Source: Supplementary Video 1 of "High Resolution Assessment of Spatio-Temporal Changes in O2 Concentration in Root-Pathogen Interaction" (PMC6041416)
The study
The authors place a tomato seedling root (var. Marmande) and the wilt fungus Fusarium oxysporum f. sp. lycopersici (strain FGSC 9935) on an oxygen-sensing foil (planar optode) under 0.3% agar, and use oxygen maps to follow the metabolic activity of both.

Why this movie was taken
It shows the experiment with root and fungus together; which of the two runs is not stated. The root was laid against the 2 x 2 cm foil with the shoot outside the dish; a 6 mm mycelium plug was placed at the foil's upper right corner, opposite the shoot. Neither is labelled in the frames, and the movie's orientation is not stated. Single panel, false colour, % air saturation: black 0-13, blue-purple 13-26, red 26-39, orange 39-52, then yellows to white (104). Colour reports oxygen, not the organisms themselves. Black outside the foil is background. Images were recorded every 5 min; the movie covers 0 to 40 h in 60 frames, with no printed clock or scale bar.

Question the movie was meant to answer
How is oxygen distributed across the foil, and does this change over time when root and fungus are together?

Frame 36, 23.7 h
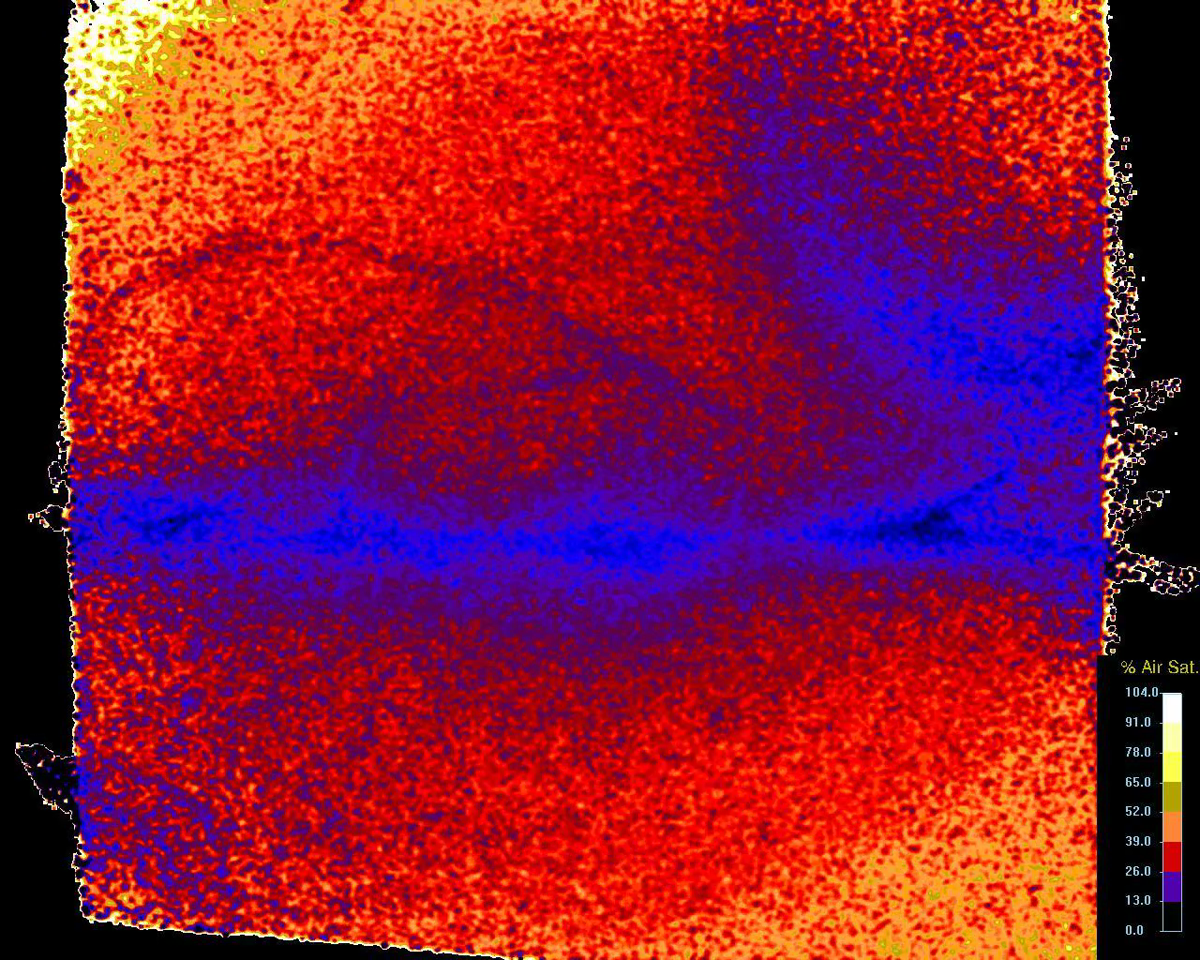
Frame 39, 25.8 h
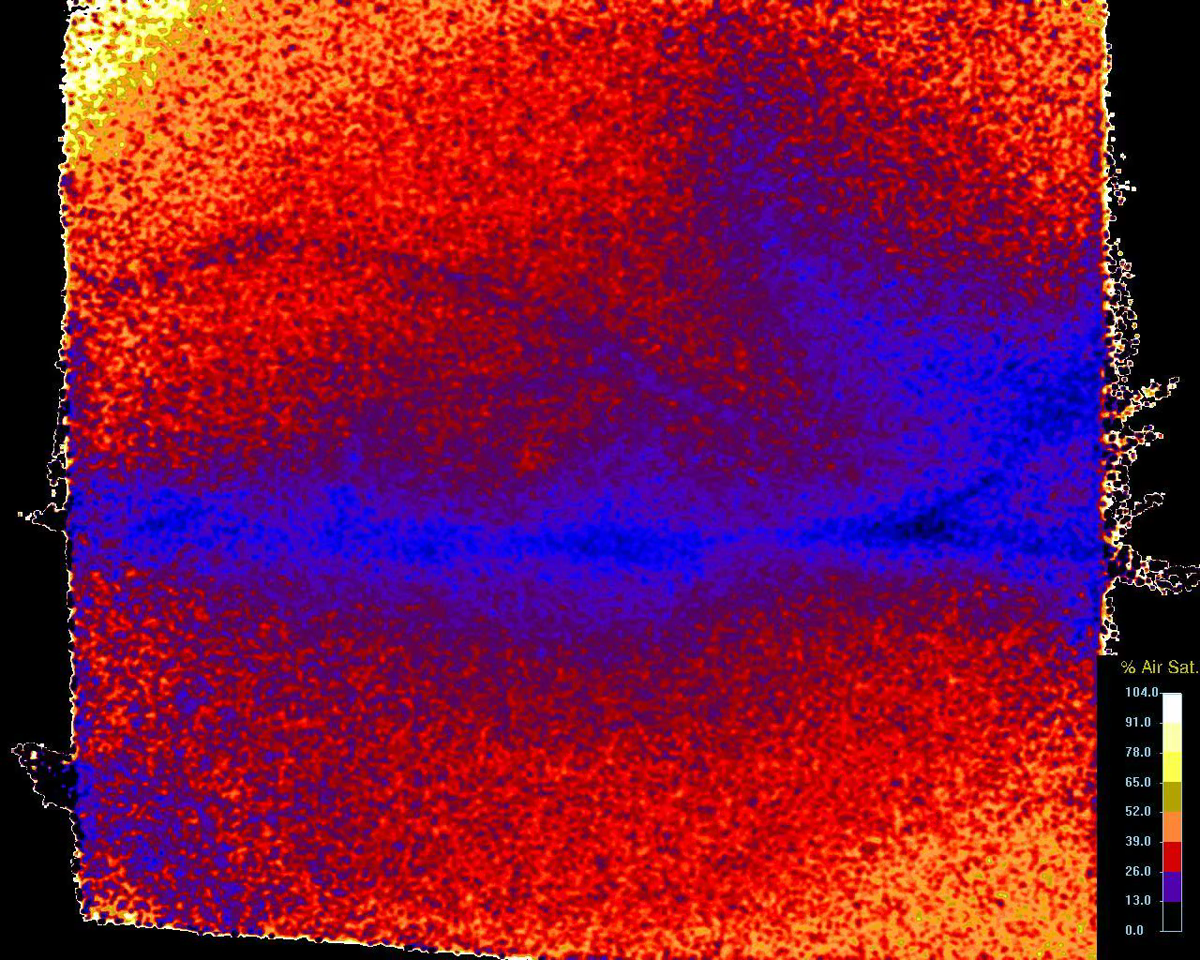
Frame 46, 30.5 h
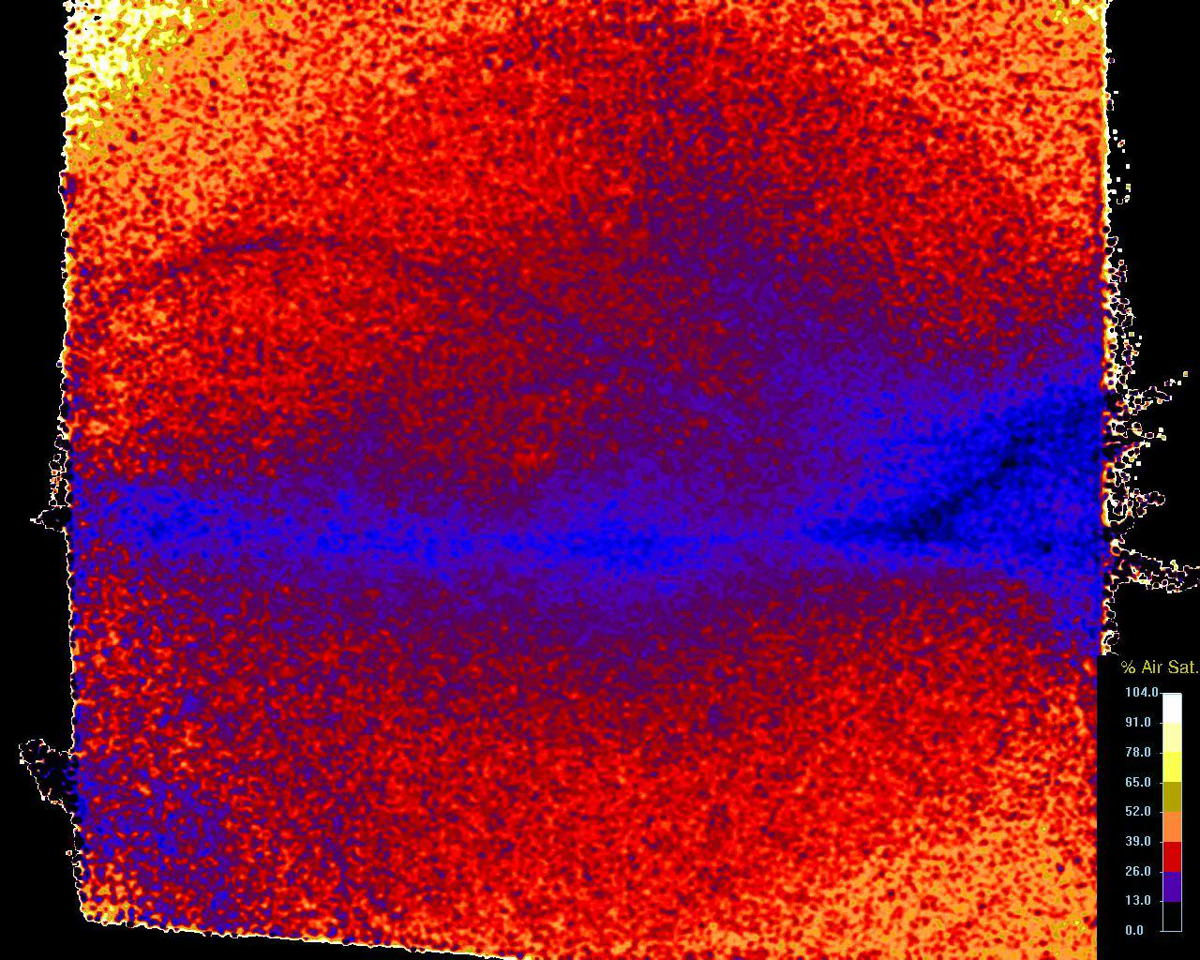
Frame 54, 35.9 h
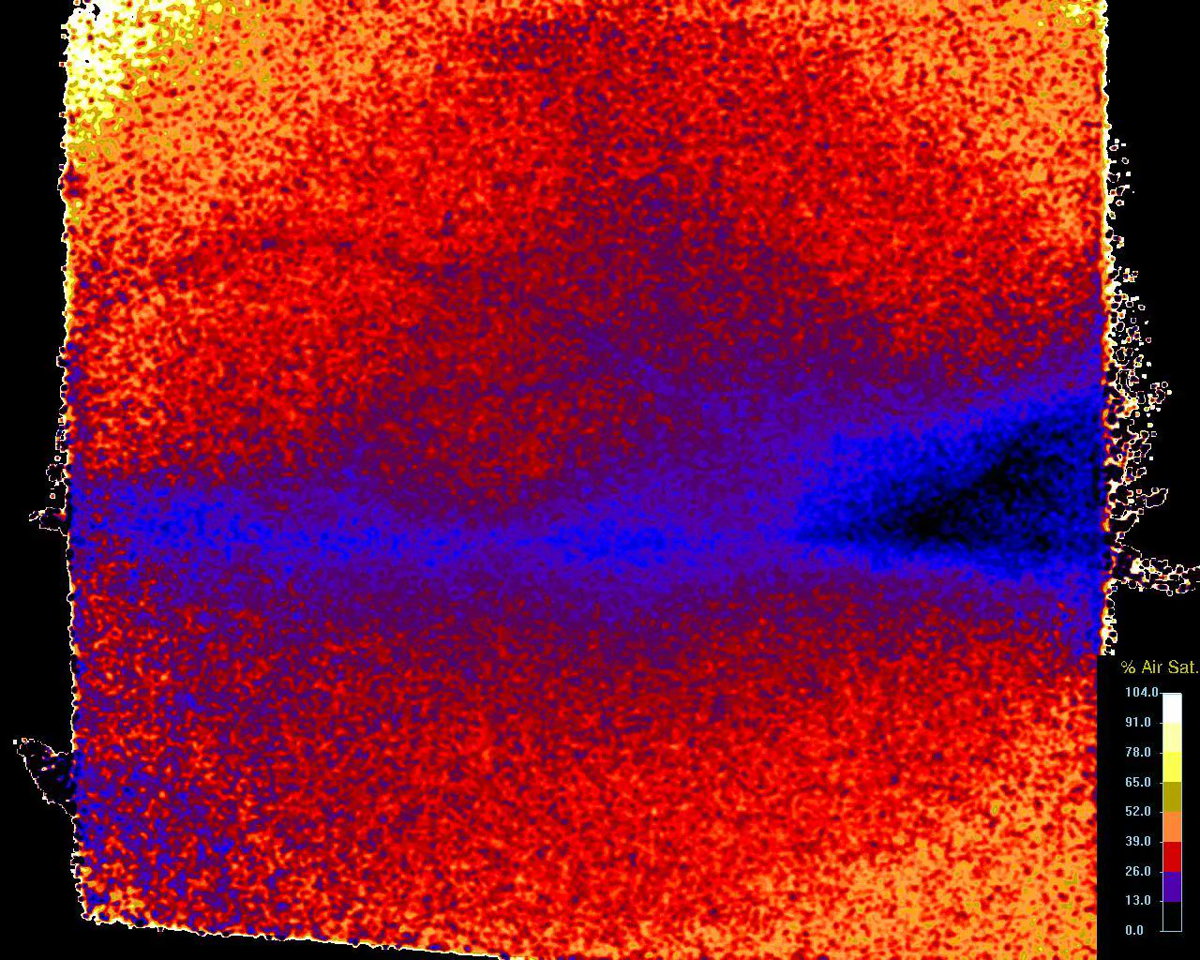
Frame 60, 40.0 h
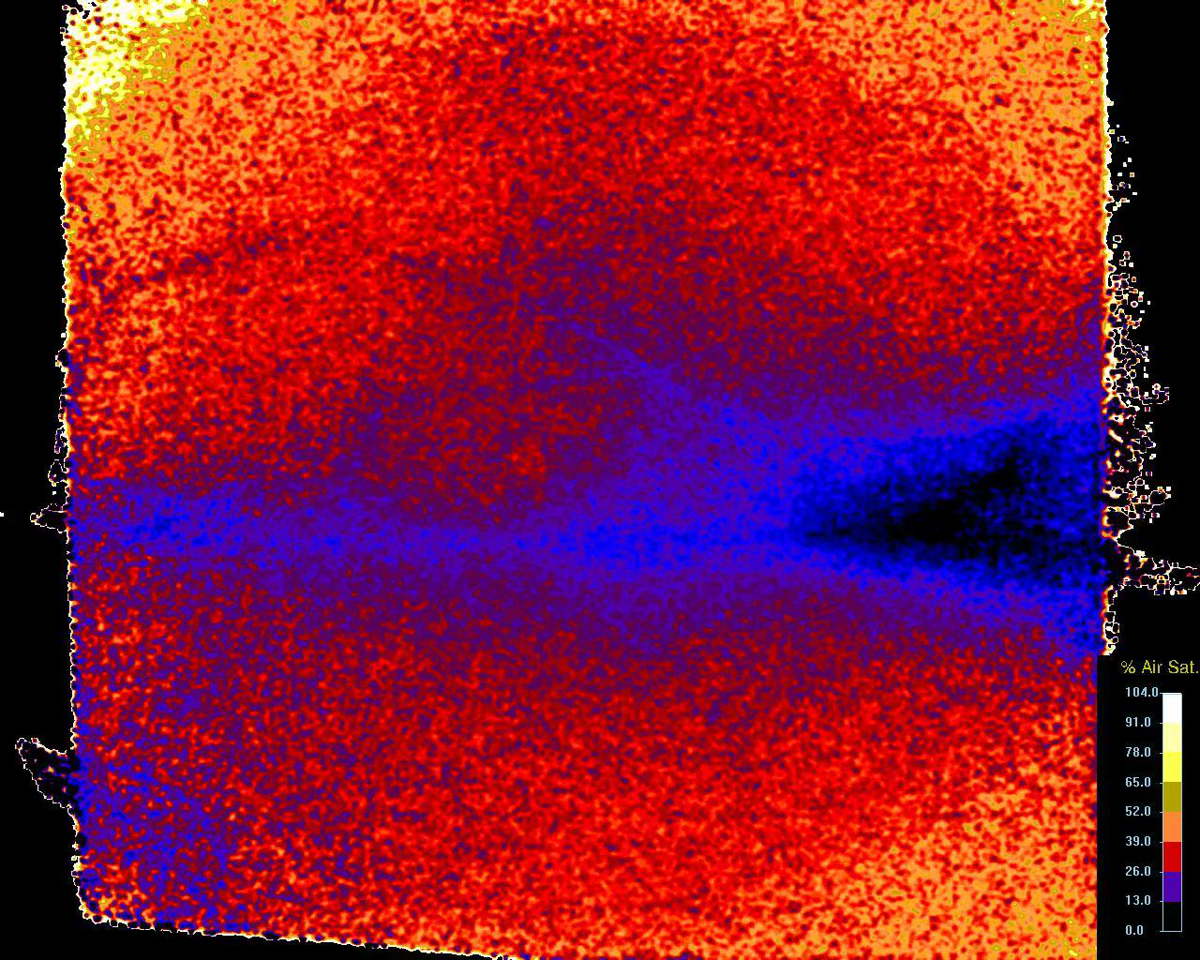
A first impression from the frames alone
The travelling fungal respiration front stops at the thin root line and becomes a stationary sink. Seen: the rootward low-oxygen patch moves steadily until about 26-27 h, when its deepest part reaches the outer end of the thin line. It then stops travelling. From about 29 h the deficit sits between the line and the main root and deepens in place, with its fungus-facing side almost fixed or slightly receding. Established: hyphae can branch and proliferate where root carbon is available, and oxygen diffusion alone gives no reason for a moving sink to stop at a particular structure. Inference: the colony changes from radial exploration to local exploitation when it meets the probable lateral. Two merging root and fungal deficits could imitate a stop, and the foil edge hides part of the front.

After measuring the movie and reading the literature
Oxygen use intensifies where fungal front meets root
In one recorded run, a fading band of oxygen use spreading from a wilt-fungus plug grows strong again where it meets a tomato root, but whether the fungus really slows or stops there, and whether the extra oxygen is used by fungus or root, cannot be told from this movie.

The fungal plug first makes an oxygen-poor disc. From about 16 h it empties from the plug outwards and becomes a crescent of oxygen use travelling away. Does its rootward part stop at a thin low-oxygen line and become a fixed sink?

The test that matters went against a true stop. I simulated a fading front that never slows, plus a fixed sink growing at the root. Its tracked peak brakes much as the real one does. The real corrected peak falls from 0.3 mm/h to about 0.16 and then below 0.1, but that is no longer evidence that the front slows. Other measurements agree: beside the root the leading edge still advances at 0.21-0.24 mm/h over 30-40 h, like bare agar; two of four rootward directions do not slow over 27-35 h, and one bare-agar direction does. Nor is the sink fixed. Its fungus-facing contour follows rootward by more than a millimetre, its tip creeps along the root, and oxygen below the root falls late. The peak passes the thin line and settles between it and the main root.

What survives is the deepening. Excess oxygen use rises again from 33 to 39 h in 5 of 11 directions, all facing the root; it falls in 5 of 11, and one is equivocal. Two static deficits with a constant-speed front do not brake and cannot give this rise. Oxygen in the wedge falls from 0.45 to 0.20 of distant agar while mid-root oxygen rises slightly, and distant agar is stable, so neither temperature nor a general root change explains it. The thin structures were there before the front; a similar thin curve elsewhere shows no gain in contrast.

The likeliest cause is fungus establishing on root carbon, but this is inferred. Alarmed root tissue could also consume the oxygen, and the foil edge hides part of the site. There is one movie; the root-free control shows no travelling ring to compare with; the clock is uncertain, since the paper's '20 h' inset resembles the movie near 17 h.

The paper reports colonisation and recovery of the fungal corner, but averages two boxes and crops the moment analysis above the root. The local renewed deepening is not plotted. Consolidation on a new resource while other mycelium regresses is known in wood-decay fungi, and expanding oxygen-poor fungal zones are known on optodes. This is a modest new case of a known kind. Labelled hyphae with a dead root or inert thread would decide both the consumer and the stop.

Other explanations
1. Front continues at unchanged speed while a separate fixed sink grows at the root, so the 'stop' is only apparent: about 40% for the kinematics, compatible with either consumer. A check shows that it reproduces the peak braking and re-intensification; the real late leading edge (0.21-0.24 mm/h) also fits continued advance. Against: in that simulation the leading edge itself slowed (0.02-0.03), so it is not an exact match.
2. Root response: contacted root tissue respires more (defence or wounding), about 25% as main consumer. For: deepest oxygen hugs the spur base and spreads along the root. Against: deepening also fills agar between the structures. Not excluded; oxygen does not name the consumer.
3. Two unchanging deficits merging, about 10%. A constant-speed null over a static root does not brake after correction, and it cannot give the renewed deepening.
4. Whole-colony exhaustion, about 5%: explains the fading but not the deepening at the root.
5. Foil-edge or gas-exchange effect, about 10%: the wedge touches the noisy right edge; but the same area was well oxygenated at 12-16 h.
6. Temperature or display drift: rejected, distant agar stable.

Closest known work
PMC6041416 (source, opened in full): nearest. Same movie; reports root colonisation and corner recovery. Left as new: the direction-resolved fading versus renewed deepening, and its place between the thin line and the main root.
PMC9239063 (opened in passages): Coprinopsis on the same optode type; an oxygen-free zone expands from 2.3 to 18 mm over 120 h. Same readout; no root.
PMC6976561 (opened in passages): wood-decay mycelium on a large new bait thickens connections while non-connected mycelium regresses. Same logic; different fungus, resource, scale and readout.
PMC10483288 (opened in passages): foraging by bait size and distance; same kind.
PMC7232452 (opened in passages): Fusarium oxysporum hyphae colonise roots; no front dynamics in the passages read.
PMC7567819 and PMC12995628 (search abstracts only): Fusarium growth directed by roots or exudates; no oxygen.

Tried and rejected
'Front brakes several-fold at the root' as a finding: withdrawn, because a never-slowing fading front plus a growing root sink gives the same peak track. Time-zero-baseline hinge fits (breaks 26-29 h): rejected, the null also broke. Raw-minimum tracking for speed: rejected, it locks onto line and root. A lateral made by or growing with the front: rejected, the lines are there from the start. Thin-line contrast on the other arm: no rise. Full 5 min resolution was not available (60 frames).

